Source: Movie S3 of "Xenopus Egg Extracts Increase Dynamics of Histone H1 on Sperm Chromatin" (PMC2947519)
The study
The authors add sperm nuclei to plain buffer or to Xenopus egg extract (cytoplasm) and compare how histone H1 binds to the chromatin, with or without added nuclear import chaperones such as RanBP7, which is known to bind H1.

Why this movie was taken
It is one of a set of FRAP (fluorescence recovery after photobleaching) recordings, here in metaphase-arrested egg extract supplemented with recombinant RanBP7 (4 µM in the matching figure). The single green channel is H1A-GFP, a somatic H1 isoform fused to GFP (1 µM in the matching figure), on chromatin assembled from sperm nuclei. According to the methods, a circle 1–2 µm across on the chromatin was bleached with the 488 nm laser for 3 s. Confocal, 60X oil objective; 100 frames covering 30 s, so about 0.3 s apart (the methods print 300 ns, probably meaning ms). No clock or scale bar; the exact bleach frame is not stated.

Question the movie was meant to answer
With RanBP7 added to extract, what happens over time to H1A-GFP fluorescence in a bleached spot, and how is H1A-GFP distributed on the chromatin?

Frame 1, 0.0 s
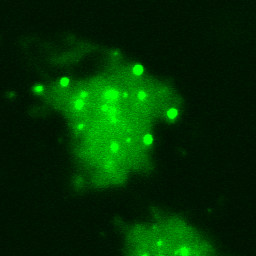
Linker histone H1 binds nucleosomes where the DNA enters and leaves, helping to compact chromatin. In living cells it is bound only transiently, letting go and rebinding over seconds to minutes. Here, demembranated-type sperm nuclei have been remodelled by metaphase-arrested egg extract, which is known to replace sperm-specific proteins with egg histones and, lacking interphase conditions, builds no nuclear envelope. H1A-GFP should therefore exchange directly between chromatin and cytoplasm. The added RanBP7, an import receptor that also shields H1's highly basic charge, could capture released H1 and limit non-specific sticking to DNA. Bleaching one spot will test how fast dark H1A-GFP leaves and fluorescent copies replace it.

At this moment H1A-GFP is concentrated on the chromatin: two irregular masses stand out far above the surrounding extract, so binding outweighs the free pool. A diffuse signal fills each mass, consistent with broad nucleosomal binding, while compact foci hold much more H1A-GFP, both within the mass and along its edges. These foci may be aggregates of H1 with nucleic acid or chaperone, or locally condensed chromatin; one frame cannot separate these. No clear bleached circle is visible, so this is probably the pre-bleach state.

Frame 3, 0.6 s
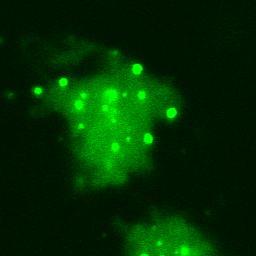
H1A-GFP remains close to steady state on the chromatin: over 0.6 s the pattern of foci holds and the diffuse signal falls by only about 5–6%. The fall is alike in both masses, so it is probably loss to imaging light rather than release of H1. No bleached circle has appeared, so these frames still look pre-bleach. A near-constant level says nothing about exchange, because H1 molecules could be leaving and rebinding at equal rates without changing the total; only the bleach can reveal that turnover.

The foci within the mass largely keep their arrangement, shifting only slightly, as expected if they are embedded in or tethered to the chromatin network. A focus at the tip of the lateral projection shifts a little more than those inside, perhaps because it is held more loosely. Faint specks out in the extract also change position or dim, probably by Brownian motion in and out of the focal plane. This favours attachment of the main foci, but does not tell whether they are condensed chromatin or adhering H1 aggregates.

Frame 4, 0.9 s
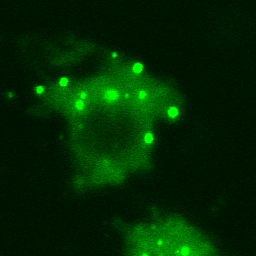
The laser has now bleached the GFP on H1A in the middle of the larger chromatin mass. H1 itself is presumably still there but dark, so the lost signal does not mean the chromatin has shed it. The diffuse signal falls steeply, and several foci inside the zone vanish while a small one at its margin dims. Foci outside it stay bright, so the bleached foci had not simply drifted away.

The zone has a soft edge, and the surrounding chromatin of this mass also looks dimmer, while the neighbouring mass keeps its level. If the bleach lasted about 3 s, as the methods say, the true gap exceeds the labelled 0.3 s. Mobile H1A-GFP could then have exchanged between the zone and nearby chromatin during the pulse, though stray laser light could give the same gradient. The faint signal left in the centre could be incomplete bleaching or early re-entry. Recovery cannot be judged yet; this is the starting point for it.

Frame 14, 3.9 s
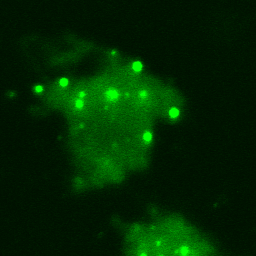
H1A-GFP is returning to the bleached chromatin within seconds, so much of the diffusely bound H1 must be letting go and being replaced. The zone is still clearly dark, however. Its centre rises from about 17% of its pre-bleach signal at 0.9 s to about 36% at 3.9 s, closing roughly a third of the gap to the surrounding chromatin, so half-recovery has not yet been reached.

The margin looks filled first mainly because it was bleached less: centre and margin regain their losses at nearly the same proportional pace. This suggests that release from binding sites, more than travel through the mass, sets the speed. In living mouse cells too, H1 exchange is not limited by diffusion [PMC4810752]. The unbleached chromatin beside the zone dims by several per cent, but so does the neighbouring mass, so imaging bleach explains much of it. Fluorescent H1 probably also arrives from the extract or from chromatin above and below.

Faint foci emerge within the zone and at its upper margin, far weaker than the unbleached ones. The small ones have regained or kept roughly a third of their earlier contrast, much like the diffuse signal, so a slower pool is not evident. RanBP7 may speed release by capturing free H1, but only a recording without it could show that.

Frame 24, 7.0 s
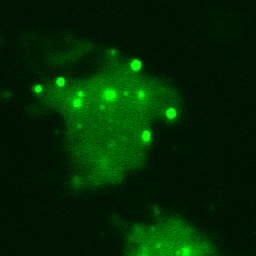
Redistribution of diffusely bound H1A-GFP is only about half complete. The bleached zone now blends into its surroundings by eye, but this is misleading: before the bleach the middle of the mass was its brightest part. At 7.0 s the centre has reached about 47% of its own earlier signal, whereas chromatin well away from the zone holds about 77–81%. About half of the original gap has closed, so H1 there is being replaced over seconds, with much exchange still to come.

The mass as a whole has gained diffuse signal since the bleach, from about 57% to 66% of its starting level, while its neighbour has lost about 10%, probably to imaging light. Mixing within the visible section alone cannot produce such a gain. Fluorescent H1 therefore probably enters from the extract or from chromatin above and below the plane.

The foci in the zone remain faint but are slowly gaining contrast, most clearly a small one at the upper margin, although movement into focus may help. The larger mass drifts slightly, carrying most foci along by unequal amounts, which fits attachment to flexible chromatin.

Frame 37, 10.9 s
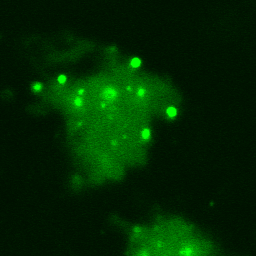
Diffusely bound H1A-GFP is still entering the former bleach zone. Its centre climbs from about 47% of its pre-bleach signal at 7.0 s to about 57% at 10.9 s, while the chromatin farther out settles near 75%, so roughly 70% of the original gap has closed. The gain is slowing, as expected when fewer dark H1 copies remain to be exchanged. The zone now about matches the neighbouring mass, although it was much brighter before the bleach. No clear dark hole is left to the eye, but recovery is not over.

Foci in and just above the zone become clearer, and a small lower one has regained about half of its earlier contrast. Slow focus movement contributes to changes elsewhere, since the large focus above the zone and the one at the lateral tip blur a little over the same interval. Because several bleached foci brighten together in step with the diffuse signal, H1 entry is the likelier main cause. Most foci shift slightly with the drifting mass, while a small one beside the large focus moves farther, suggesting looser, flexible tethering.

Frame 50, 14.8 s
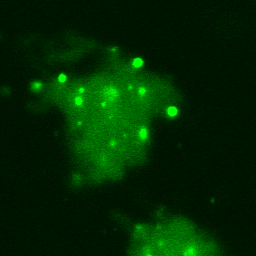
Diffusely bound H1A-GFP keeps rising slowly in the former bleach zone, from about 57% to 62% of its pre-bleach level, while chromatin outside the zone and the neighbouring mass stay level. Dark H1 is therefore still being exchanged for fluorescent copies. Since the surroundings no longer dim as the zone gains, supply from the extract, or from chromatin outside the focal plane, is likely.

Small foci in the zone sharpen and gain signal. One at the upper margin is now close to its earlier contrast, and the larger lower one climbs markedly. Foci well outside the zone, including one at the upper tip, sharpen too, while the large focus above the zone and the one at the lateral tip blur further. Slight axial movement of the chromatin therefore adds to the change, but the bleached foci also rise with the diffuse signal, which supports genuine H1 entry.

The chromatin also flexes: the focus on its side margin shifts inward while the top one moves sideways in the opposite direction. The neighbouring mass drifts as a whole, so the two probably move independently.

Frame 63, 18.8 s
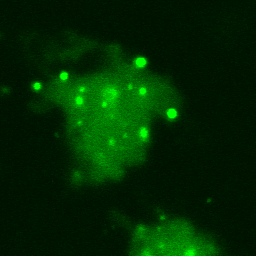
Diffusely bound H1A-GFP continues its slow gain in the former bleach zone, reaching about 67% of its pre-bleach level while the surrounding chromatin stays near 75%. More than four-fifths of the original gap has closed. The exchange is thus in a slow late phase rather than finished.

The foci in the zone still gain H1A-GFP overall. A small one at its side margin rises steadily and the larger lower one dips and then brightens, whereas the faint central one fades for a time. Unbleached foci also change, in both directions. The one at the upper tip, sharp until about 15.5 s, blurs with some flicker and is faint by about 18.2 s, whereas the one at the lateral tip becomes compact between 18.2 and 18.8 s. Such irregular, partly reversible changes fit chromatin moving through the focal plane; the steady rise of several bleached foci fits H1 exchange better.

Bright foci on the margins shift more than most interior ones, and in different directions, suggesting that the edge chromatin is looser and flexes locally rather than the mass drifting rigidly.

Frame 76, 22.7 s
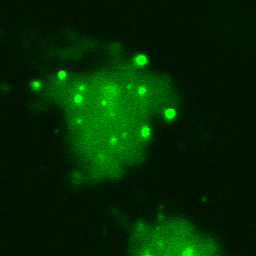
Diffusely bound H1A-GFP in the former bleach zone approaches the level of its surroundings: it holds about 69–70% of its pre-bleach signal, against about 75% farther out. The core of the mass is again brighter than the neighbouring mass, as it was before the bleach, although it remains below its own starting level. The zone gains while its surroundings hold steady, so fluorescent H1 still seems to be supplied from outside the visible section of chromatin.

The bleached foci follow the same course. The larger lower one is bright again, smaller ones have regained roughly two-thirds of their contrast, and the faint central one is discernible again. The focus at the lateral tip softens, and the large one above the zone spreads into a hazy patch, which still fits movement through focus. H1 in the bleached foci therefore probably exchanges on a timescale like that of the diffuse pool.

The chromatin keeps flexing locally. The side-margin focus and a lower interior one shift outward toward that margin, mostly after 20.6 s, while a weak focus between them barely follows and those on the projections move the opposite way. Rigid drift cannot explain this; flexible tethering, pushed by thermal motion or flow, probably can.

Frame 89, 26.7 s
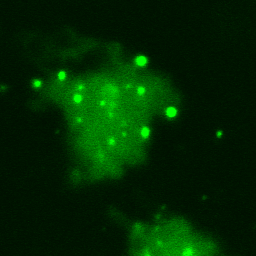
Diffusely bound H1A-GFP in the former bleach zone is now nearly even with its surroundings on its own terms: it holds about 72% of its pre-bleach level against about 77% outside. It is still creeping upward, and the core stays brighter than the neighbouring mass. The bleached foci hold or slightly increase their regained signal, so rapid replacement of most H1, in foci as well as in diffuse chromatin, is the best reading. A small slower fraction remains possible.

The extract also carries H1A-GFP in particles. A hazy one beyond the side margin wanders for a few seconds, then becomes compact and bright between 26.1 and 26.7 s, probably by diffusing into focus. Focus-like H1 clusters can therefore exist away from the main chromatin masses. This modestly favours the marginal foci being adhering H1 aggregates, although the particle could be a loose chromatin fragment.

The chromatin flexes only slightly: several interior foci shift toward the lateral projection while the one at its tip moves inward, consistent with local, flexible tethering.

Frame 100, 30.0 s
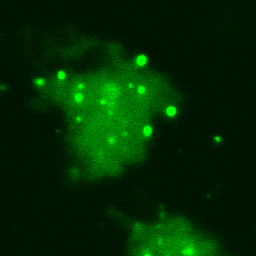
Diffusely bound H1A-GFP ends the recording almost evenly replaced: the former bleach zone holds about 74% of its pre-bleach signal against about 77% in the surrounding chromatin, so about 95% of the original gap has closed. The whole mass has regained diffuse signal, from about 57% just after the bleach to 77%, while the unbleached neighbour sits near 88%. Most H1 here therefore exchanges within tens of seconds, with fluorescent copies probably supplied by the extract or by chromatin outside the focal plane. The small bleached foci hold about three-quarters of their earlier contrast, much like the diffuse signal, so the movie gives no good evidence for a slow focal pool. RanBP7's contribution cannot be judged without a recording lacking it.

The particle in the extract goes hazy by 27.9 s and is compact again by 29.4 s, while wandering toward the larger mass and back. This reversal supports diffusion through the focal plane rather than H1 gain and loss. The marginal foci barely move by comparison, so they are probably held by chromatin, whether as adhering aggregates or condensed regions. The focus at the lateral tip softens as it shifts slightly inward, consistent with continued local flexing.

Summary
Linker histone H1 binds nucleosomes transiently, so chromatin can keep a constant H1 load while individual molecules come and go. In this metaphase extract with RanBP7, H1A-GFP was concentrated on two chromatin masses, as a diffuse signal, strongest in the middle of the larger mass, plus bright foci (0.0–0.6 s). The laser cut the middle of that mass to about 17% of its signal by the frame labelled 0.9 s, although the pulse itself may have lasted about 3 s. Fluorescent H1A then returned steadily: the centre reached about 36% of its earlier level at 3.9 s, 47% at 7.0 s, 57% at 10.9 s, 67% at 18.8 s and 74% at 30.0 s. Half of the gain took about 5–6 s, and the slow rise lasted to the end. Centre and margin recovered at nearly the same proportional pace, which suggests that release from binding sites sets the speed. The whole mass gained diffuse signal, from 57% to 77%, while the neighbour lost about 12%. Bleached foci recovered alongside the diffuse signal, and the chromatin drifted and flexed throughout.

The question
Yes, the movie answers this clearly for one recording. H1A-GFP returns to the bleached zone, half of the gain coming within about 6 s, and by 30 s the zone is almost level with the surrounding chromatin (74% against 77% of pre-bleach). It looks even by 7 s only because this part of the mass was brightest to begin with. H1A is spread throughout the chromatin, densest in the core, with bright foci inside and along its edges. Small bleached foci regain about three-quarters of their contrast. The exact rate is uncertain because exchange may have begun during the bleach, and focus drifts.

The companion recordings give context. In plain buffer the bleached segment stays at about 5–6% for 30 s, so rapid exchange is not a property of H1 on sperm chromatin alone; extract factors, or the remodelled chromatin they make, are needed. In extract without added RanBP7, recovery is also fast, half in about 3–4 s. This pair therefore shows no speeding by RanBP7, but one recording of each, with different bleach positions, cannot settle its effect. In living mouse cells half-recovery of somatic H1s takes roughly 16–26 s or more [PMC4810752], so exchange here is fast.

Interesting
First, the foci do not behave as a locked pool. Bleached foci brighten in step with the diffuse signal, suggesting that aggregates or condensed chromatin trade H1 about as fast as the rest. I am moderately confident, since focus shifts add noise and the brightest foci are saturated. Bleaching single foci in z-stacks, with DNA and RanBP7 labelled, would test this.

Second, the mass regains signal while chromatin outside the zone stays level after about 10 s. H1 may enter from the soluble extract pool, perhaps carried by RanBP7, or from chromatin above and below the plane. I am confident of the gain and unsure of its source. Bleaching an entire mass while varying free H1A-GFP and RanBP7 would separate these.

Third, the large focus above the zone is compact at 3.9 s, ring-like at 10.9 s and hazy from 22.7 s, while several nearby foci stay sharp. Defocus is likeliest, but dispersal of an H1 cluster is possible; confidence is low. Fast z-stacks with low light exposure would distinguish them.

